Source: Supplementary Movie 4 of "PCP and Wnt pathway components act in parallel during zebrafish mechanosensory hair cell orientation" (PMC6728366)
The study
The authors ask how the planar cell polarity (PCP) and Wnt pathways contribute to the orientation of mechanosensory hair cells in neuromasts, the small sense organs of the zebrafish lateral line. They compare wild-type larvae with mutants of each pathway, using fixed stainings and live confocal imaging.

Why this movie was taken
It is one of a set following hair cells live in wild type and mutants. This larva, 3 days post fertilization, is mutant for the core PCP gene vangl2. It carries Tg(myo6b:β-Actin-GFP), which labels hair cells with GFP-tagged actin (shown in white); the actin-rich cuticular plates at the cell tops are used to read orientation. The companion wild-type movie is a top-down view, and this one is presumably the same. Single panel, anaesthetised larva, one frame every 30 min, clock printed from 0 to 870 min. Scale bar 5 µm. The small white dot is not explained.

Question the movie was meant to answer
How are the hair cells of a vangl2 mutant neuromast oriented relative to each other, and does this stay the same or change during the recording?

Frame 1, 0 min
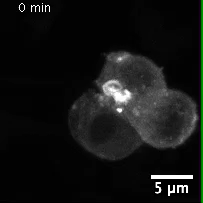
This is a small vangl2-mutant neuromast with three hair-cell bodies grouped around a shared centre, where at least two have built polarized, actin-rich apices. Hair cells detect water movement with a bundle of actin-filled stereocilia rooted in the cuticular plate, beside a kinocilium whose base sits in an actin-poor gap at one side of the plate. Bending the bundle toward the kinocilium excites the cell, so the gap marks its preferred direction. In wild-type neuromasts, sibling hair cells usually point in opposite directions along one axis: Emx2 helps choose the direction, and Vangl2, a core PCP membrane protein, helps align cells to the axis. The movie tests what alignment remains without Vangl2, and whether it changes.

β-Actin-GFP is weak in the cell bodies, with darker rounded areas that are probably nuclei, and very bright in two touching apices. One plate is a ring with an off-centre actin-poor area; its neighbour is a dense, saturated mass with a notch. Each cell therefore seems to have its own asymmetry, consistent with PCP loss disturbing coordination more than polarity within a cell. The gap and notch both appear to lie toward the upper-body cell, not clearly opposed, but one frame is weak evidence. No comparable plate is clear for the third cell; the small separate dot could be an immature apex or only a marker.

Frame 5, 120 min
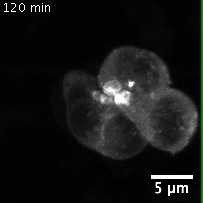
The lower, dimmer part of the neuromast now resolves into two young hair cells, so the group has four clear cell bodies, not three. A partition is first hinted at by 30 min and is clear by 120 min. Hair cells usually arise as sibling pairs; no cleavage was seen, and faint apical patches already present at 0 min favour a pair that was born earlier and overlapped at the start. The outer young cell extends thin protrusions around 60 min and then a blunt lobe, suggesting active motility while the pair settles. Behind that lobe, a barely visible body shows from about 90 min, perhaps a progenitor just switching on the myo6b reporter.

The pair's nascent apices brighten beside the older plates: by 90 min the outer one is a tiny β-Actin-GFP ring, while the inner one is mainly a bright spot, too immature to show orientation. The two mature plates stay in contact, the denser one keeping its actin-poor notch toward the upper-body cell; the other's gap is now less distinct. The mature cells thus show no clear reorientation.

The separate dot shifts around the dense plate, so it is unlikely to be an anchored immature apex.

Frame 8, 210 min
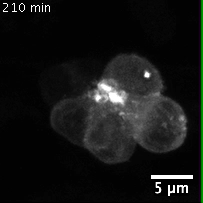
The neuromast is adding another pair of hair cells while the older ones keep their polarity. Beyond the outer young cell, which withdraws its lobe by 150 min, the very faint body already present at 120 min is exposed as one elongated shape at 150 min. At 180 min two separate rounded bodies lie there, so a progenitor that had just switched on the myo6b reporter probably divided between these frames, although no cleavage is visible and drift into focus could contribute.

The two mature plates now read more clearly: each has dense actin on the side facing the young pair and a dimmer, gap-bearing side facing the upper-body cell. Their dense bands run nearly parallel and their gaps point roughly the same way, rather than in the opposed directions typical of wild-type siblings. Neither visibly turns over these 90 min, though whether they are siblings is unknown.

Both nascent apices of the older young pair are small rings by 150 min, and a bright actin spot lies where they meet. That spot could be a shared contact rather than the dense side of either apex, so neither young cell yet has a polarity that can be read without Vangl2.

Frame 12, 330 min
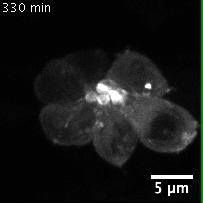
The neuromast is now a six-cell rosette: the mature hair cells keep their polarity while two younger pairs develop. The faint pair stays visible as two bodies and brightens, especially the outer one, as expected if its myo6b reporter is accumulating, though neither cell shows a clear apex. The older young pair, overlapping at 210 min, now lies side by side, its cells narrowing toward the shared apical centre.

That pair's two apical rings enlarge and remain adjacent, and the bright spot between them fades by 330 min. The inner ring has actin around most of its edge, so neither young cell has a stable gap.

Both mature plates still have dense actin facing the young pair and gaps facing the upper cell. From 210 to 330 min their dense bands stay within about 15° of parallel, so these two cells remain similarly oriented without Vangl2. Their neighbours are not static: the right-hand cell's outer end becomes pointed and actin-rich, and other cells extend fine tips, probably basolateral protrusions exploring surrounding support cells or nerve endings, neither of which is labelled.

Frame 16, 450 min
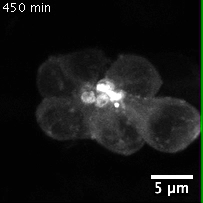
The older young pair is widening its apices while the newest pair starts building its own. The outer young apex, a small patch at 330 min, becomes a ring with internal actin speckles by 420 min, probably cuticular-plate actin and perhaps the first stereocilia. Its neighbour stays a ring, but neither has a stable gap, so their polarity cannot yet be read. A faint β-Actin-GFP patch appears beside them by 390 min and is ring-like by 420 min, where the newest pair's bodies converge, so it is probably one of that pair's apices. A further very faint body shows beyond the upper cell from 360 min, perhaps another progenitor or pair switching on the myo6b reporter.

The cell bodies are more mobile than their apices. The older young pair's bodies part widely at 420 min and touch again by 450 min, and the inner cell loses its pointed tip, while their apices stay neighbours, presumably held by junctions with support cells.

The upper mature plate keeps a dimmer side toward the upper cell, but from 390 min its slim dense band thickens into a block, as if bundle or plate actin were being added. The denser plate's notch is now hard to see through saturation. Their similar alignment is therefore less certain here.

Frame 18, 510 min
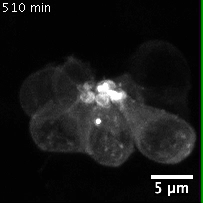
The mature apices keep their places while the cell bodies beneath them move substantially. At 480 min the upper hair cell is still plump, but by 510 min only a small, dim wedge remains beside the plates. Because both bright plates persist, its body probably shifted or left the imaged depth, though the frames cannot exclude shrinkage or damage. The upper plate keeps a dimmer side facing that cell's former position, but its dense actin is now a broad block with a bump rather than a slim band, so a change in angle could not be ruled out; saturation also limits the denser plate.

The very faint body beyond the upper cell brightens, and at 480 min a bright boundary clearly divides it in two. This is probably a third new pair switching on the myo6b reporter, although no cleavage was seen.

The older young pair keeps two distinct apical rings, still without a reliable gap. Beside them, the newest pair's small apex is joined by a second faint patch by 510 min, probably the sibling's. The right-hand and lower cells put out short tips at 480 min that are mostly gone by 510 min, indicating transient basolateral motility.

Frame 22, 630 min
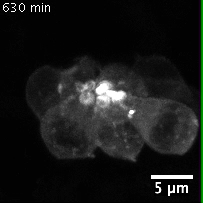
The newest hair-cell pair is now building both its apices, while the dense actin of the mature upper plate changes shape. Beside the older young pair's outer ring, the two newest apices are clearly separate by 540 min and ring-like by 630 min. Their bodies separate more clearly, and a bright actin patch appears near their contact at 630 min, perhaps local cortical remodelling.

The older young pair's inner apex gains its first one-sidedness: from 570 min a dense strip lies on the edge facing the upper mature plate, with a dimmer area opposite. This probably marks early cuticular-plate or bundle growth, though the polarity is provisional. Its sibling gains internal actin without a reliable gap.

The upper hair cell was not lost, since its body is back beside the plates by 540 min, so its apparent collapse was probably a shift in shape or depth. Its neighbouring plate keeps a dimmer fringe toward that body, but the former slim band is now a compact mass too rounded to give a direction. The denser plate stays elongated, about 20° from its earlier axis, with its notch hidden by saturation. Stable orientation can no longer be assumed for the pair.

The faint pair beyond the upper cell persists. The wandering dot becomes two-lobed, suggesting loose fluorescent material rather than a drawn marker.

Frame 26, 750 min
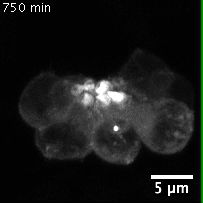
The two mature plates lose their parallel arrangement. Between 660 and 720 min the compact actin of the upper plate resolves into a band again, but now steeply angled, about 75–80° from the band of the denser plate, which barely changes. At the same time the bright contact between them starts to open: a darker space appears by 690–720 min. The upper apex may have turned as its junctions remodelled, or its growing bundle may have been rearranged and leaned over; without a kinocilium marker these cannot be separated, nor can the direction of the turn. The adjoining upper cell body fades from view again.

The older young pair is also polarizing. The inner cell keeps its dense strip toward the upper plate and is dimmer opposite. From 690 min the outer cell gathers β-Actin-GFP from a central speckle into a bar across its apex, with the broader dim part toward its sibling. The two biases are not opposed as in typical wild-type siblings, but orientation remains provisional.

The newest pair's two small rings enlarge, still without a reliable gap, while the bright patch between their bodies is gone by 660 min, so it was brief. A weak ring-like patch beside the upper plate from 690 min may be the first apex of the faint third pair.

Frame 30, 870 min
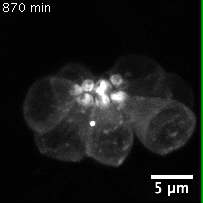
The neuromast keeps adding hair cells, and the mature apices end in a new relative arrangement. The upper plate's dense band stays steep from 750 to 870 min, roughly 60–80° from the denser plate's band, so the near-parallel alignment at 210–390 min has not returned. The dark space between the two plates widens, and the upper band now runs almost end to end into the actin of the older young pair's inner apex. The denser plate, where the right-hand cell's tapering neck leads, keeps its place, but its notch stays hidden, so only its axis can be read.

The inner young apex changes too: its strip, which lay along the edge facing the upper plate at 750 min, tilts from 780 min and crosses the apex by 870 min, with dimmer areas on both sides. Its sibling keeps a bar of actin, less compact at 870 min. Orientation thus seems still labile in these mutant cells, although bundle growth could also move the dense actin.

The weak patch beside the upper mature plate is now a distinct β-Actin-GFP ring with a central speckle, clear from 840 min. The faint bodies beyond it probably form a third new pair, but only one apex is certain. One of the newest pair's rings also gains a central speckle, with no readable gap. A brief actin patch flares beside that pair's outer body at 810 min, as one did earlier at their contact.

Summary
A neuromast grows by adding hair cells, usually as sibling pairs from dividing progenitors. Each cell builds an actin-rich cuticular plate and a stereociliary bundle, whose asymmetry sets the water direction it senses. At 0 min two touching apices were already strongly labelled and asymmetric. A young pair was distinct by 120 min, with two small apical rings by 150 min. A faint body present from about 90 min became two by 180 min, and this second pair showed one apex by about 420 min and two by 540 min. A third faint body, visible from 360 min, was clearly double at 480 min and had one clear ring by 840 min, giving seven apices at 870 min. No division was actually seen. New apices went from patch to ring to ring with central actin; the first young pair also developed dense strips. In other work, polarized bundles take about 8 h from first myo6b-driven GFP [PMC7806267], so the later rings are probably too young to read. Without Vangl2, the cells could still appear, build apices and develop asymmetry.

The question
The mature cells' relative orientation appears to change. At 210–390 min their dense actin bands were within about 15° of parallel and their dimmer sides faced broadly the same way. The upper plate's band thickened into a compact mass, and from 720 min it lay 60–80° from the denser plate's, which shifted only about 15–20°. The inner young cell's strip also moved, mainly after 750 min. A true turn of the apex, a rearranged or leaning bundle, or both would fit, and saturation hides the kinocilium side. The companion wild-type movie looks different: its plates settle into two orderly rows, and gaps in its youngest pair face each other across the midline. Vangl2 mutants are known to have randomized hair-cell orientation while about half the cells still express Emx2 [PMC6067750]. This single neuromast fits loss of alignment between cells rather than of asymmetry within them, but cannot prove the cause.

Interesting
1. The upper plate's band changed angle as its contact with the denser plate opened (690–720 min). Junction remodelling might turn an apex that no longer has PCP cues to hold it. In mouse cochlea, hair cells lacking Vangl proteins also reorient, toward the correct direction [PMC13245905]. I am fairly sure of the timing, not the cause. Live imaging of a kinocilium marker with a junction marker, in mutants and wild type, would separate rotation from bundle growth.

2. The newest pair's apices became visible roughly 100–120 min apart (about 420 and 510–540 min). Siblings may mature unequally, since Emx2 delays apical protrusion in the cell that expresses it [PMC7806267]. Confidence is low, since one apex could have been hidden. An Emx2 reporter and full z-stacks would test this.

3. Outer hair-cell surfaces repeatedly extended short-lived tips (60, 330 and 480 min). These could explore nerve endings or support cells, or simply reflect body movement. I am confident they occur but not what they do. Co-imaging labelled afferents at shorter intervals, then ablating the nerve or mildly inhibiting Arp2/3, would help separate these options.

